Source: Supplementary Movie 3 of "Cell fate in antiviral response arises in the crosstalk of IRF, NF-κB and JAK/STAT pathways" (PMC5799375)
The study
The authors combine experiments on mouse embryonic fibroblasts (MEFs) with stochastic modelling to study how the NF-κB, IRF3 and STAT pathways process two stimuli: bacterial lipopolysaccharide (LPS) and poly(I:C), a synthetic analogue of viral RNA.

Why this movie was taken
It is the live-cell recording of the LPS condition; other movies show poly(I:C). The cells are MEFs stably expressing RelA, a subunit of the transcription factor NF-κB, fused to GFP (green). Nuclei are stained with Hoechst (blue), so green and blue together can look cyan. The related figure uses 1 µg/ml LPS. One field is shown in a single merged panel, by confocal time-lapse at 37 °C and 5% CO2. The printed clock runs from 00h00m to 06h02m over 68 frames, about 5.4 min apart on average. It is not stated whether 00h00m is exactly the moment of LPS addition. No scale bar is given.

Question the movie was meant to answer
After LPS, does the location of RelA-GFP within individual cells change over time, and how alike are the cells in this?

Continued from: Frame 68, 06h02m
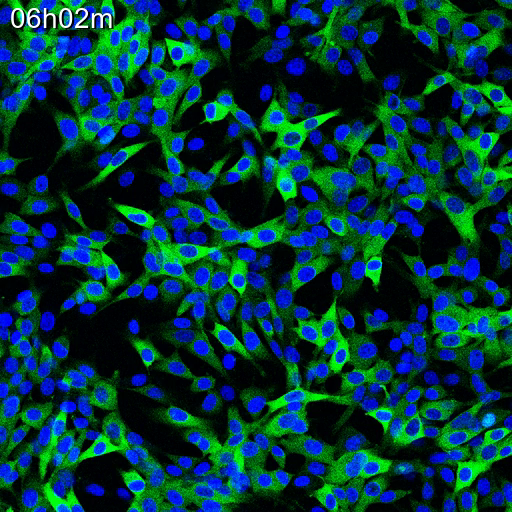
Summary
NF-κB works here as a switch with delayed self-inhibition. IκB proteins hold RelA in the cytoplasm. From other work, LPS acting through TLR4 activates IKK, which destroys IκBα and frees RelA to enter the nucleus. RelA then induces IκBα, which exports it, and A20, which damps IKK. Only RelA is visible here, so these other steps are inferred.

At 00h00m most cells excluded RelA from their nuclei. Import was visible in scattered cells by 00h21m, rose steadily to about 00h37m and peaked at about 00h48m–00h54m, when about 60% of scored nuclei held RelA at or near the cytoplasmic level or above. Some nuclei were emptying by 01h05m. Export was widespread by 01h26m, although many nuclei still held RelA, and most responders were back to cytoplasmic retention by 01h48m–02h10m, with a slower tail to about 03h20m. The typical nuclear-to-cytoplasmic ratio went from about 0.35 to 1.05 and back to about 0.4. From then to 06h02m no shared second wave appeared, only brief, doubtful gains in a few nuclei. Cells meanwhile crawled, retracted and exchanged contacts without obvious RelA import. Two neighbouring cells apparently entering mitosis, and a few rounded or dying ones, mixed RelA with chromatin for other reasons.

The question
Yes, RelA location changes: responding cells share one import–export cycle, followed by about four hours of mainly cytoplasmic retention. They agree in the order of events and in the final state, but differ in onset, strength and duration. Among cells that could be followed, half-maximal import spanned about 13 to 54 minutes and half-emptying about 58 to 113 minutes; earlier importers tended to empty earlier. Some bright cells show no clear import, and a few keep intermediate nuclear RelA.

The movie answers the first half clearly and the second partly. The contrast between 00h00m, 00h43m, 01h26m and 02h10m shows the cycle; 03h09m, 04h36m and 06h02m show the quiet state. Crowding, crossing cells, focus and undetectable reporter limit single-cell comparison. No untreated control or addition time is given; a companion poly(I:C) recording shows no comparable shared wave in its first two hours, which makes handling or imaging an unlikely cause but does not replace a control.

The single cycle is notable. In other work, LPS-treated macrophages mostly show smaller later peaks [PMC5431130], and GFP-p65 fibroblasts given TNF keep oscillating [PMC2747007].

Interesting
Some bright cells keep excluding RelA during the first wave, while dimmer neighbours import it. Of the cells followed, only about a third in the brightest third reached strongly nuclear RelA, against nearly two-thirds of the others. Excess RelA may induce matching IκBα, or TLR4 signalling may be weak. I am fairly sure of the pattern, but not of its cause. Tracking cells, then staining them for IκBα and surface TLR4, would separate these; a TNF challenge would test whether the shared pathway works.

A large spread cell near the lower edge keeps slightly raised nuclear RelA for hours, at about 0.4–0.65 of its cytoplasm against about 0.35 in typical bright cells. A similar cell right of the gap holds more, then fades after about 05h19m. Slow feedback, polyploidy or cytoplasm above and below a flat nucleus could explain them. The excess is small, so confidence is low to moderate. Z-stacks, Hoechst-based DNA content and an IKK inhibitor would help.

Strong retraction, loss of contact and new contacts occur while nuclei stay RelA-poor, so mechanical change alone seems insufficient to reactivate NF-κB after the pulse. This is fairly secure for the visible cases, but sustained damping of IKK could hide an effect. Stretching or wounding cells with and without LPS, including A20-deficient cells, would test it.

